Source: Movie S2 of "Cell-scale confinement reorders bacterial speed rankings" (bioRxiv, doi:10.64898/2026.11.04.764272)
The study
The authors built a PDMS microfluidic device with eight parallel channel widths in one field of view, and compared how eight bacterial species with five types of motility system move in open chambers and in channels about as wide as a cell.

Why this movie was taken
It shows all eight species in the device. Unlabelled cells, in their own growth medium with 0.4% methylcellulose, were filmed by phase contrast at 24 °C. After background subtraction, the static channel structure is coloured magenta and moving cells green; there is no fluorescent marker. Each panel is one species, named above it. First half: C. jejuni (bipolar flagella), C. insecticola and B. anthina (polar bundle), S. enterica (peritrichous). Second half: V. fischeri (polar tuft), V. alginolyticus (single polar flagellum), F. johnsoniae (gliding, no flagella), B. subtilis (peritrichous). Channel widths, top to bottom: 0.80, 1.00, 1.25, 1.50, 1.75, 2.00, 2.50 and 3.00 µm; height 2 µm. Real-time playback; clock in seconds, possibly restarting for the second half. Scale bar 50 µm.

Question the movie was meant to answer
How do cells of each species move along channels of different widths, and how do the species compare?

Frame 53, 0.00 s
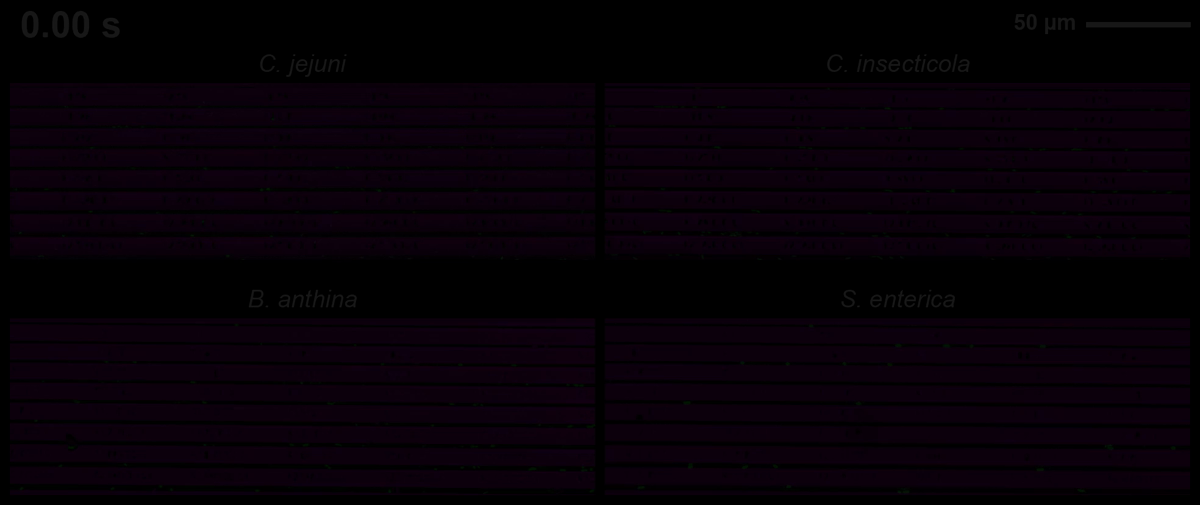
Each cell is a self-propelled swimmer in a channel that can be nearly as narrow as its body. In these four species, ion-driven rotary motors turn helical flagella against the surrounding fluid while the body counter-rotates; methylcellulose makes that fluid more viscous. The layouts differ: one or more flagella at both poles in *C. jejuni*, a bundle at one pole in *C. insecticola* and *B. anthina*, and filaments all over the body in *S. enterica*, which must gather behind the cell to push it. Close walls add drag and leave little room for filaments or for turning, so the experiment asks which layouts still produce thrust there. In other work, *C. jejuni* and *C. insecticola* can wrap their flagella around the body and move like a screw, which might help, but filaments cannot be seen here.

At the start, all four species already occupy channels. In narrower channels, *C. insecticola* cells lie lengthwise, mostly in single file, so the walls already restrict their orientation. In the widest ones they sit side by side and at angles, showing room to turn. *C. jejuni* cells are fainter, probably because they are slender. One frame cannot show who is swimming, stalled or stuck, so speed and reversals remain open.

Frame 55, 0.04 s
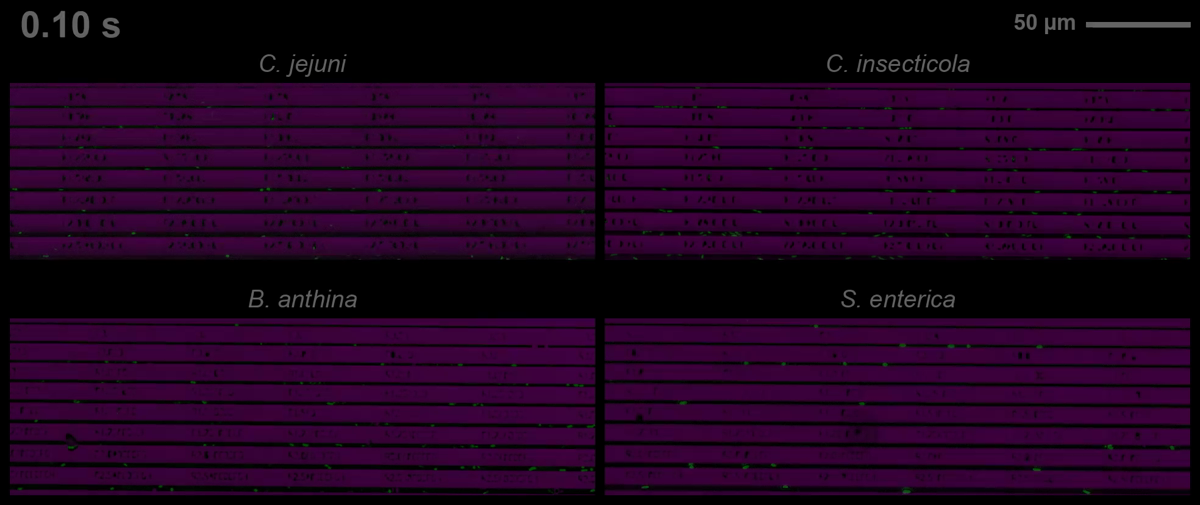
*S. enterica* and *C. jejuni* are already swimming in this first step, about 0.1 s on the movie's own clock, so their motors were running before the view opened. Although the picture is still fading in, some cells can be matched: *S. enterica* cells in the narrow channels advance about 1–2 µm each, some toward one another, while a *C. jejuni* cell in the 0.80 µm channel covers about 4 µm and one in a mid-width channel about 7 µm.

The *C. insecticola* cells that can be matched stay in nearly the same places. The file of cells in the 0.80 µm channel keeps its order and spacing, and the tilted, crowded cells in the wider channels largely keep their orientations. Shifts are mostly under about 1 µm, close to what can be resolved here, which makes swimming at well over 10 µm/s unlikely for most of them. It cannot separate slow swimming from a brief pause, jamming against neighbours, or adhesion to the wall. No stop, turn or reversal is clear in any species.

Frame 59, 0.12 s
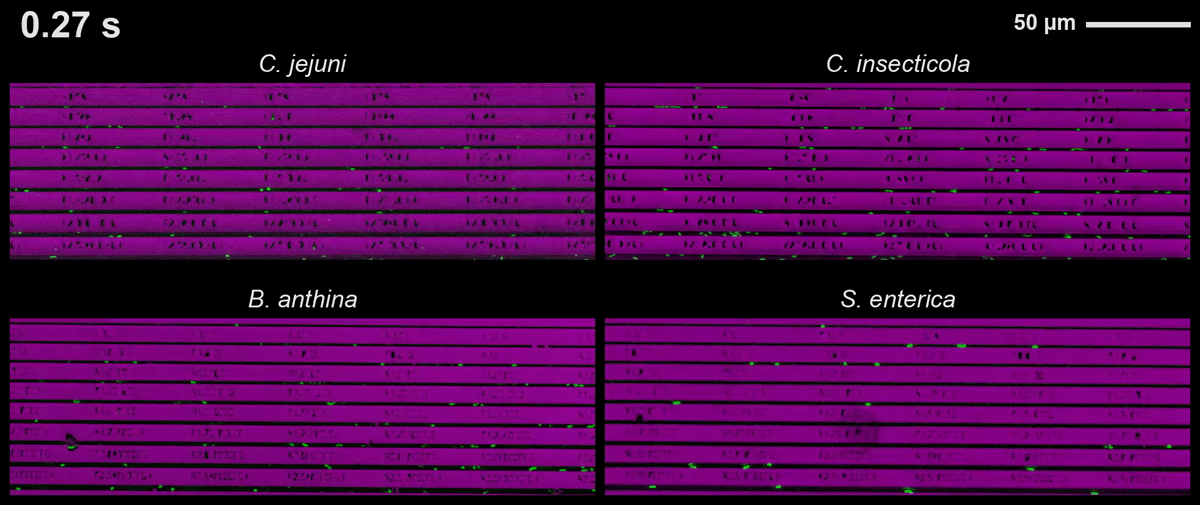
Some *C. jejuni* and *S. enterica* cells are now clearly swimming, so their flagella produce enough thrust to overcome wall drag. Over about 0.17 s on the movie's clock, a few *C. jejuni* cells in intermediate and wide channels advance roughly 6 to 11 µm, about 35 to 65 µm/s, while neighbours barely move. *S. enterica* cells advance about 2 to 3.5 µm, or 12 to 20 µm/s, even in some of the narrowest channels. Two in the same narrow channel move toward each other, which argues against flow carrying them and for self-propulsion.

A peritrichous bundle can therefore still push in at least some tight channels, probably by trailing behind the body. The *C. jejuni* speed fits a screw-like body with polar flagella in viscous medium, but whether filaments wrap is unseen.

The tightly packed *C. insecticola* file still holds its place, and I see few clear advances in *B. anthina*. Pausing, jamming and adhesion remain possible, and no reversal is evident yet.

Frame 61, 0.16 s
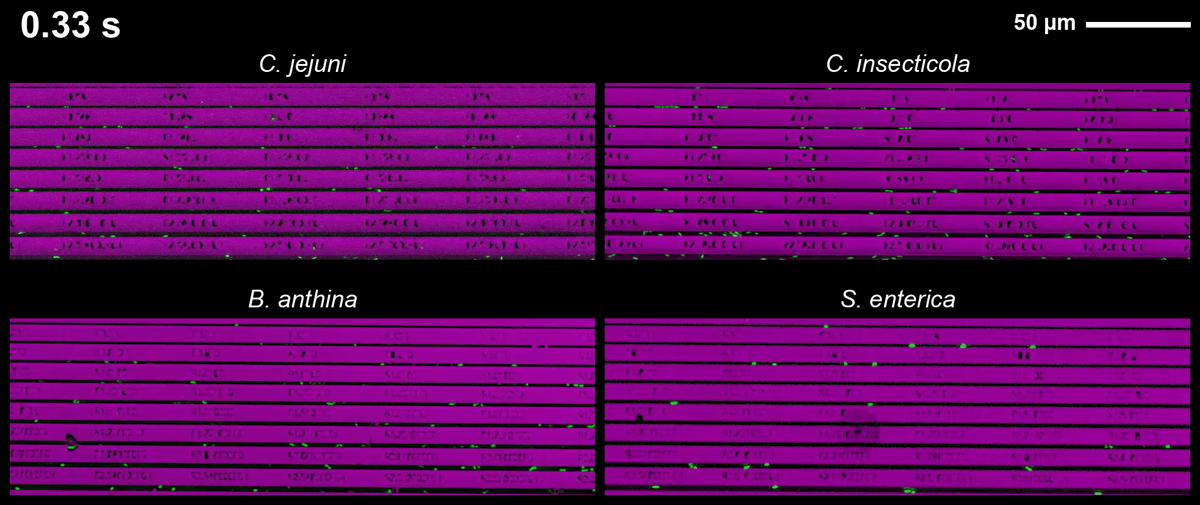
*C. jejuni* and *S. enterica* keep swimming over this 0.06 s on the movie's clock, while most *C. insecticola* cells still go almost nowhere. Several *S. enterica* cells shift about 1 to 2 µm along their channels, including narrow ones, in line with the earlier speeds, so their flagella sustain thrust rather than giving one brief push. In *C. jejuni*, single cells appear at or vanish from places in the middle channels between frames, as fast swimmers would, though faint contrast makes them hard to track.

In *C. insecticola*, the tight file and the crowd in the 2.50 µm channel keep their arrangement, but so do isolated cells with nothing blocking them in intermediate channels. Jamming therefore cannot be the whole explanation. Adhesion, idle motors, or slow swimming against wall drag remain possible, and a reversal pause shared by so many cells looks less likely. *B. anthina* shows little clear displacement, and I see no definite reversal.

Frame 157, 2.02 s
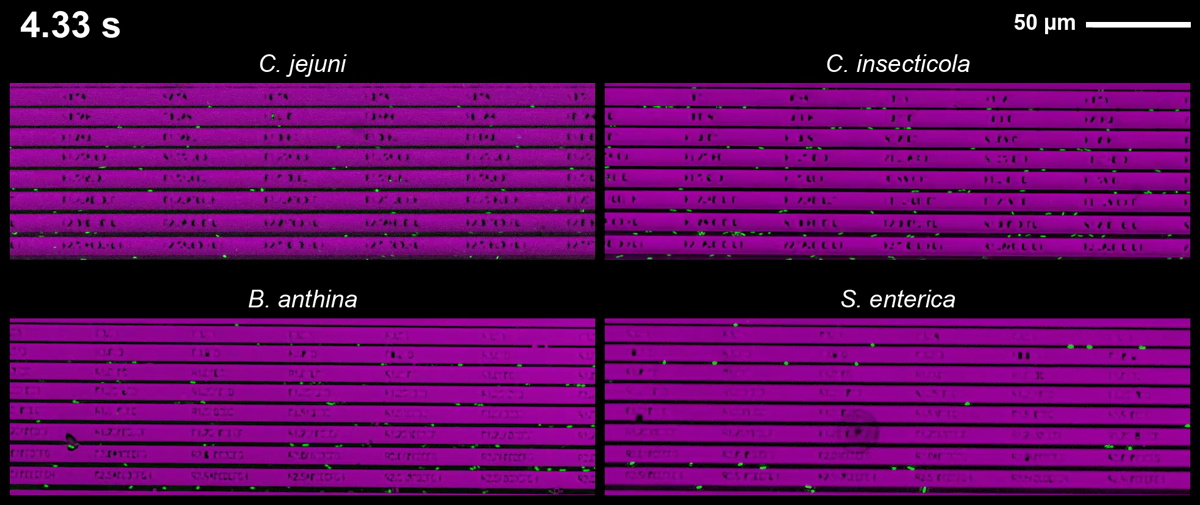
Given four seconds on the movie's clock, *S. enterica* sustains long runs even where its body nearly fills the channel. In the narrowest channel in view, an extra one above the listed 0.80 µm, a cell advances about 6 µm, stalls for nearly 1 s, then swims almost 50 µm the other way at about 17 µm/s. In the 0.80 µm channel, one cell meets an oncoming neighbour, turns back within about 0.4 s, and ends up among three moving the same way, which fits reversal better than pushing. The bundle probably reforms at the opposite end, as filmed in *Salmonella* inside 1 µm passages [PMC12820085].

*C. jejuni* runs straight for over 100 µm in the 0.80 µm channel at about 25–45 µm/s, in both directions, with slender cells passing one another; one reverses twice. A pair in a middle channel stays put, probably adherent.

*B. anthina* mostly shifts no more than 1–2 µm in tight channels, but a few cells swim in the 2.50 and 3.00 µm ones, and one there turns back. *C. insecticola* proves to be slow rather than immobile: many cells creep at about 3–6 µm/s and reverse, and the narrow file begins to loosen. Flagellar wrapping remains untested.

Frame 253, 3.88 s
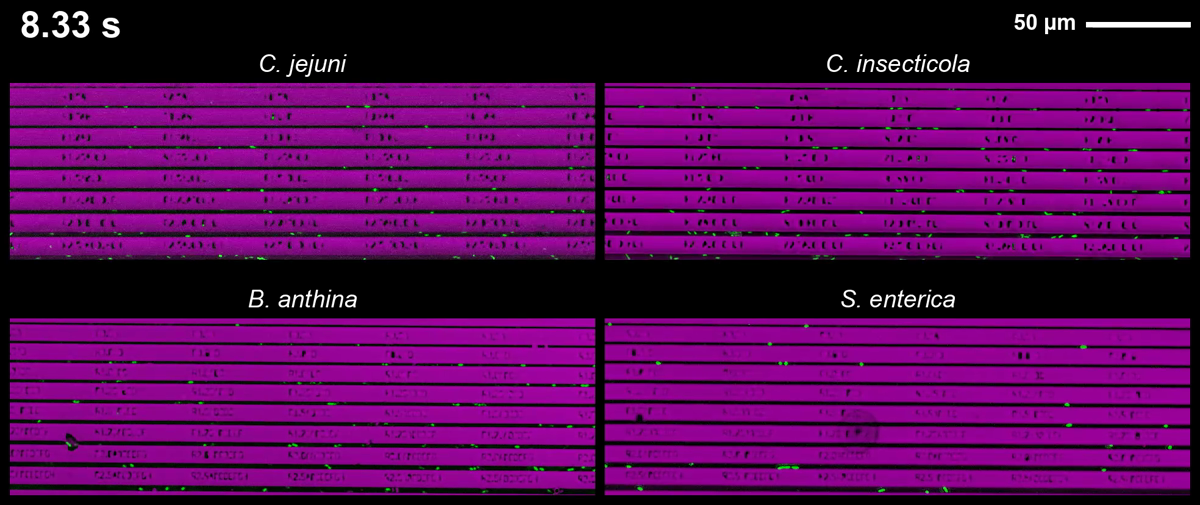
Tight walls still allow thrust and even reversal. In *S. enterica*'s narrowest channel, one cell backs almost 20 µm, reverses near 5.4 s on the movie's clock, then swims about 50 µm the other way at roughly 18 µm/s. A second cell enters about 15 µm, pauses, and goes back out. Opposite headings in one channel rule out flow as the cause, and the peritrichous bundle probably reforms at the other end.

*C. insecticola*'s file in the 0.80 µm channel loosens slowly. The outermost cell creeps away at first, speeds up to about 8 µm/s and leaves; the next follows about 8–10 µm and stops; others stay behind. The background subtraction hides cells that sit still, so the gap looks emptier than it is. In the 1.25 µm channel, another cell runs almost 60 µm without stopping at about 14 µm/s, well above the usual 3–6 µm/s.

*C. jejuni* keeps a steady 25–45 µm/s through the 0.80 µm channel, and some cells reverse there. *B. anthina* stays nearly fixed in narrow channels, yet one cell in the 2.50 µm channel swims about 35 µm at up to 13 µm/s before slowing beside a fixed cell. Room seems to matter more for this species. Flagellar wrapping stays untested.

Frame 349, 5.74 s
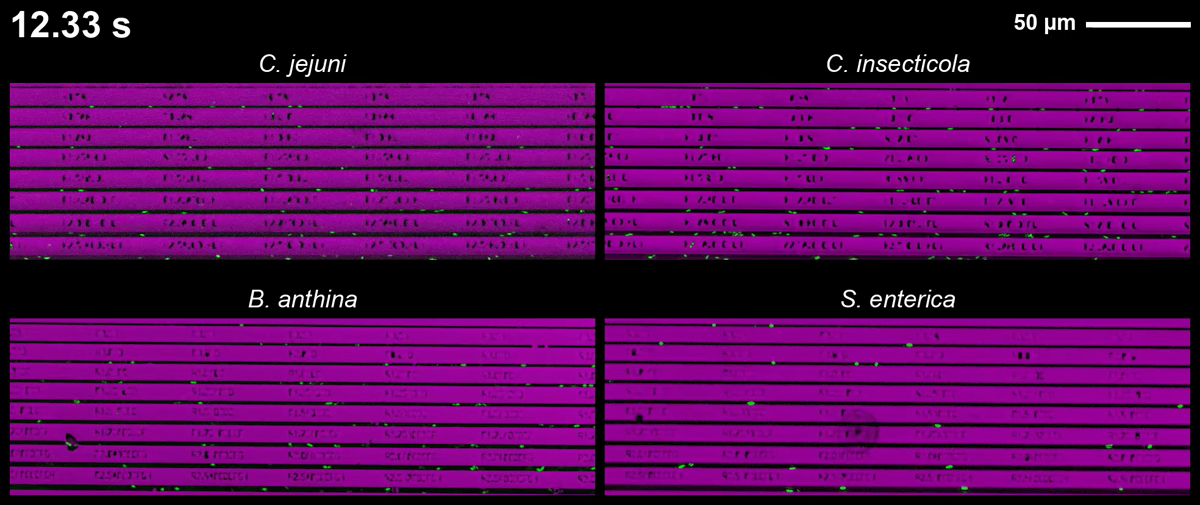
*S. enterica* keeps swimming in tight channels but can be held up at one site. In the 0.80 µm channel, one cell swims about 80 µm in one direction over 4 s on the movie's clock, near 20 µm/s, so its bundle probably stays stable behind the body. In the still narrower channel, a cell stops at about 9 s for 2 s and then backs away. It stops at exactly the place where it stalled near the start, so a local narrowing or sticky spot is more likely than a failing motor.

*B. anthina* shows a strong effect of space. Its cell in the narrowest channel begins to creep, covering about 2 µm at near 0.5 µm/s, while a few others drift 1–3 µm either way. In the 2.50 µm channel, the earlier swimmer gets past the fixed cell and runs again at about 14 µm/s. Wall friction, weak adhesion or a cramped polar bundle could explain the narrow cells.

*C. insecticola*'s file in the 0.80 µm channel closes up again, as the cell that had moved out swims back to the group. Crowding persists in the 2.50 µm channel. *C. jejuni* continues its straight runs at every listed width.

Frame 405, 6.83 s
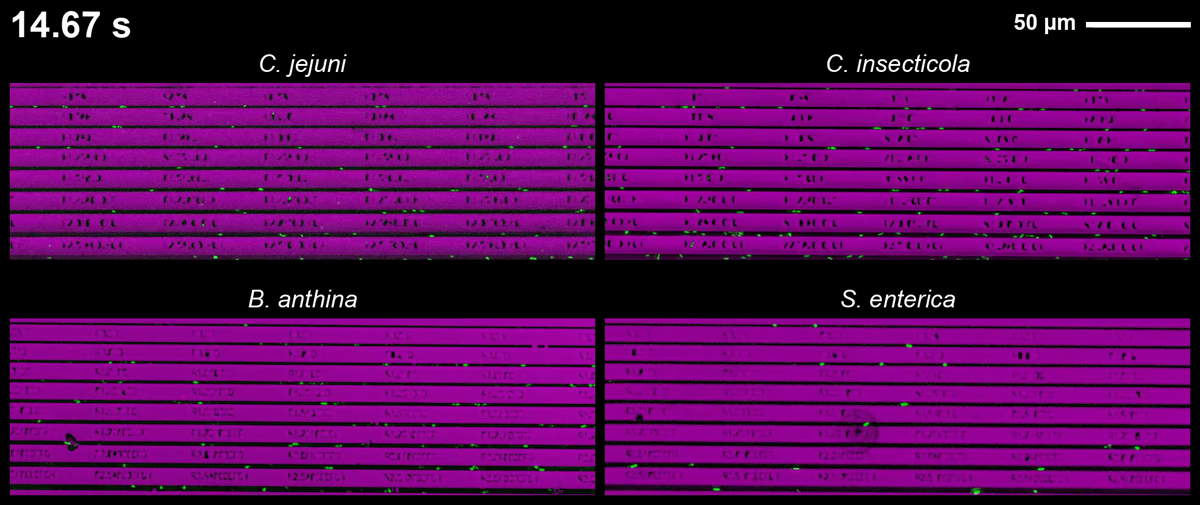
Reversal, rather than failure of thrust, can leave an *S. enterica* cell with no net progress. In the 0.80 µm channel, one cell backs about 17 µm at roughly 20 µm/s, nearly stalls from about 13.2 to 13.8 s, then swims back at a similar speed to almost exactly where it began. The stall probably reflects the time needed to break up the peritrichous bundle and rebuild it at the other end. In the 1.50 µm channel, another cell runs about 73 µm at a steady 30 µm/s or so, yet one in the wider 1.75 µm channel makes only about 15 µm/s, like the narrow-channel cells. Individual variation therefore explains the difference better than width.

In *C. jejuni*, a closely spaced pair in the 0.80 µm channel advances together at about 55 µm/s, so tight walls need not slow this species much; two others sit still in that channel. *B. anthina*'s narrowest-channel cell creeps only 1–2 µm farther, while the swimmer in the 2.50 µm channel runs on at about 14 µm/s, stops near 13.7 s and begins to back up. *C. insecticola* stays crowded in its wide channels.

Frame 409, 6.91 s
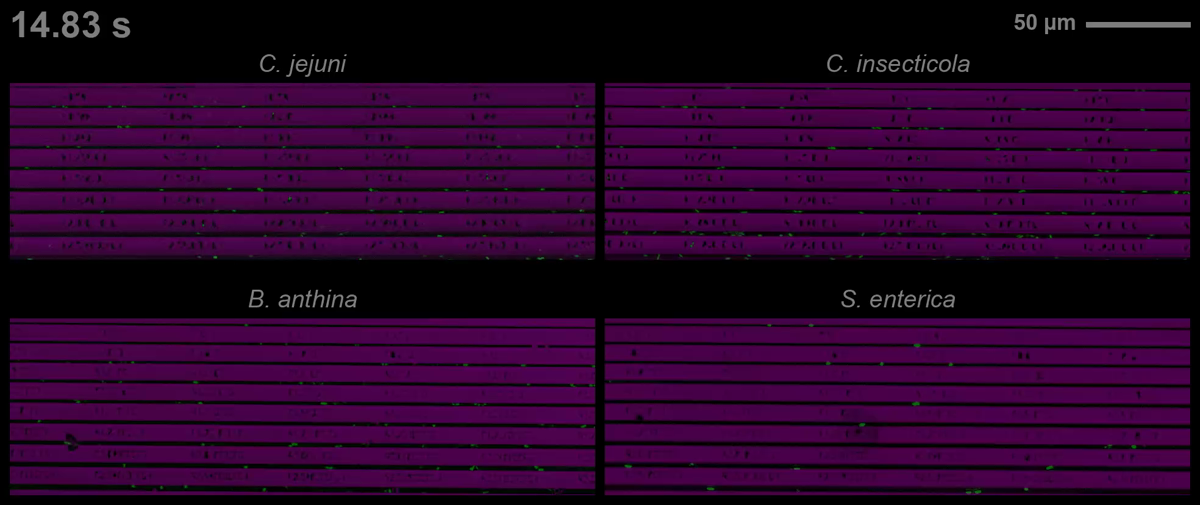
In the last 0.16 s of this half, by the movie's clock, no cell clearly changes its behaviour. *S. enterica* keeps thrusting: two cells in its narrowest channel move the same way by about 2–3 µm (roughly 12–19 µm/s), and one in the 1.50 µm channel covers about 6 µm, near 35 µm/s. Channel width alone cannot explain that difference, because a cell in the wider 1.75 µm channel moves only about 2 µm, near 12 µm/s. In the 1.00 µm channel one cell sits still between two that advance, so the state of each cell's motors or bundle probably matters more.

*C. jejuni* can be matched better here. One cell in a mid-width channel moves near 50 µm/s or more, but several in the 0.80 µm channel reach 50–70 µm/s while others in narrow channels make only 20–30 µm/s, so tight walls do not set its speed either.

Most *C. insecticola* cells shift under 1 µm, with one near 11 µm/s in a wider channel and the crowd intact. *B. anthina*'s creeping cell would move only about 0.1 µm, too little to detect. The dimming is the movie fading out. Whether flagella wrap remains unseen.

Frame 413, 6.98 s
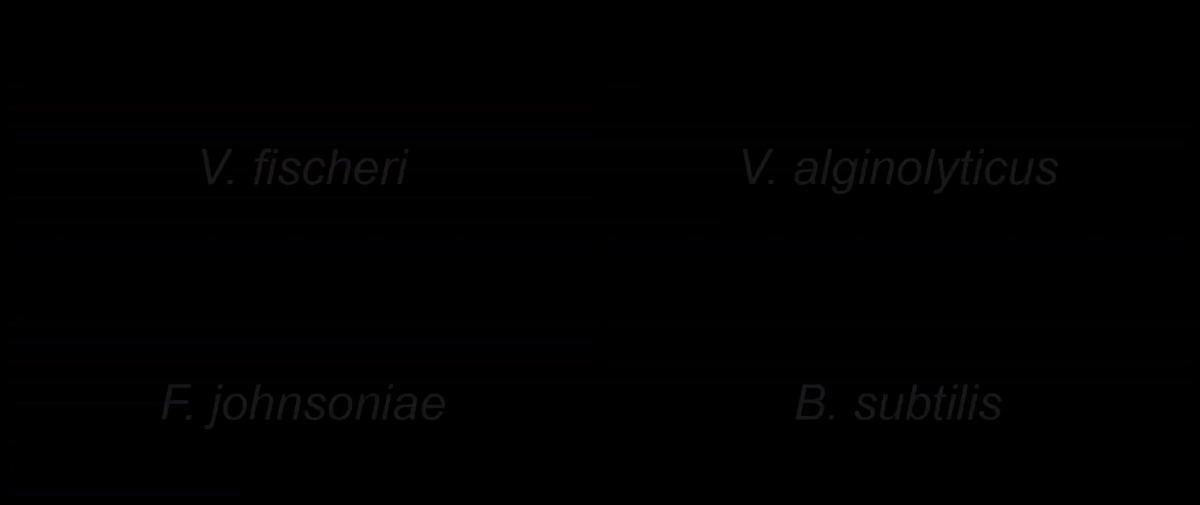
The first set of species ends without a new behaviour. In its last 0.1 s on the movie's clock, *S. enterica*'s mid-width swimmer advances about another 3–4 µm, so it keeps its speed near 35 µm/s, and *C. insecticola*'s wide-channel crowd holds. The movie then cuts to a title for the other four species. No cells can be made out yet, so this frame says nothing about their motility.

The new set changes the propulsion question. *V. fischeri* (polar tuft) and *V. alginolyticus* (one polar flagellum) push from one end. *B. subtilis* is peritrichous, so it tests whether *S. enterica*'s success in tight channels belongs to that layout or to that species. *F. johnsoniae* has no flagella: in other work, motors in its envelope carry adhesins along the cell surface, which pull on whatever they touch. For a glider, nearby walls could therefore give traction rather than just drag, though at only micrometres per second.

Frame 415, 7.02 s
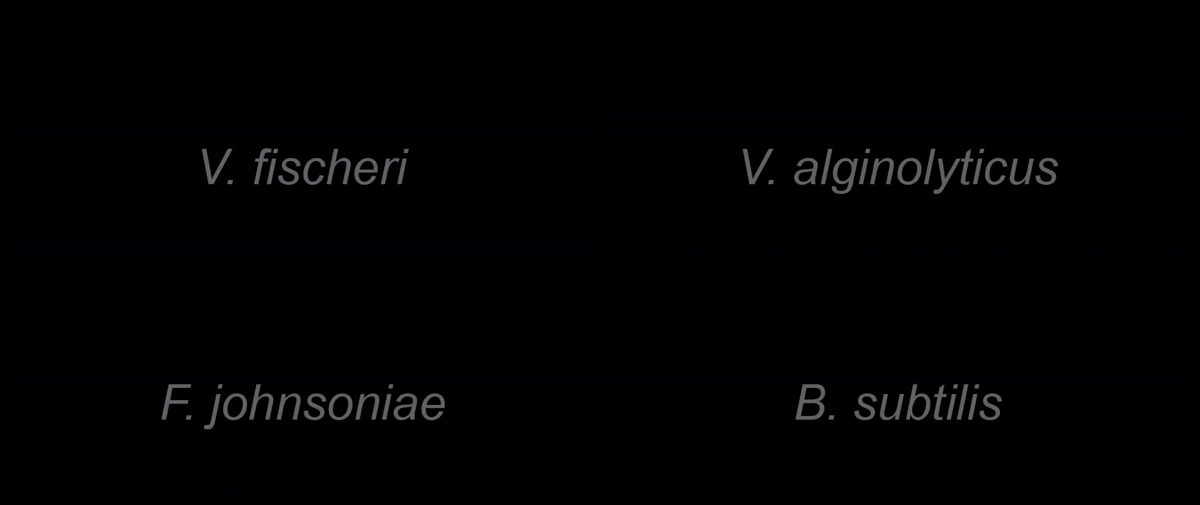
No cells of the second set are visible yet: only the species names have brightened, so this interval says nothing about how these four swim or glide, and the earlier comparisons stand unchanged.

One prediction is worth holding for when the cells appear. In other work, *V. alginolyticus* backs up simply by switching the rotation of its polar motor, then reorients with a flick of the flagellum as it resumes forward swimming [PMC4640873]. It has no bundle to rebuild, so its reversals in tight channels could be quicker than *S. enterica*'s, most of which cost about 0.2–0.6 s of stalling. Walls would probably block the flick's turn, leaving the cell shuttling back and forth.

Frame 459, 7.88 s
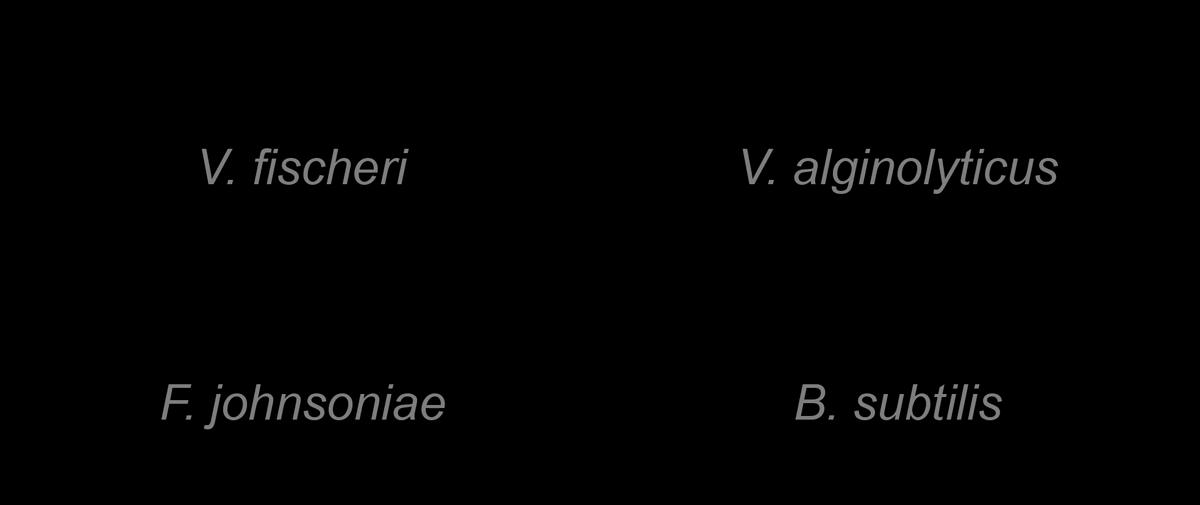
No cells of the second set appear in this interval: the title only brightens and begins to fade, so nothing is learned yet about how these four species move, and the earlier comparisons stand.

One refinement to my earlier framing is needed. I said *B. subtilis* would test whether *S. enterica*'s success in tight channels belongs to the peritrichous layout, but it is not a clean test. Wall drag and the space left for filaments depend on the gap between body and wall, and in other work *B. subtilis* is about 0.8 µm wide and often grows as longer cells or chains. It could therefore fill the narrowest channel and slow down, or be absent from it, even with a fully working bundle. Comparing the two species at a similar gap, rather than in the same channel, would be fairer.

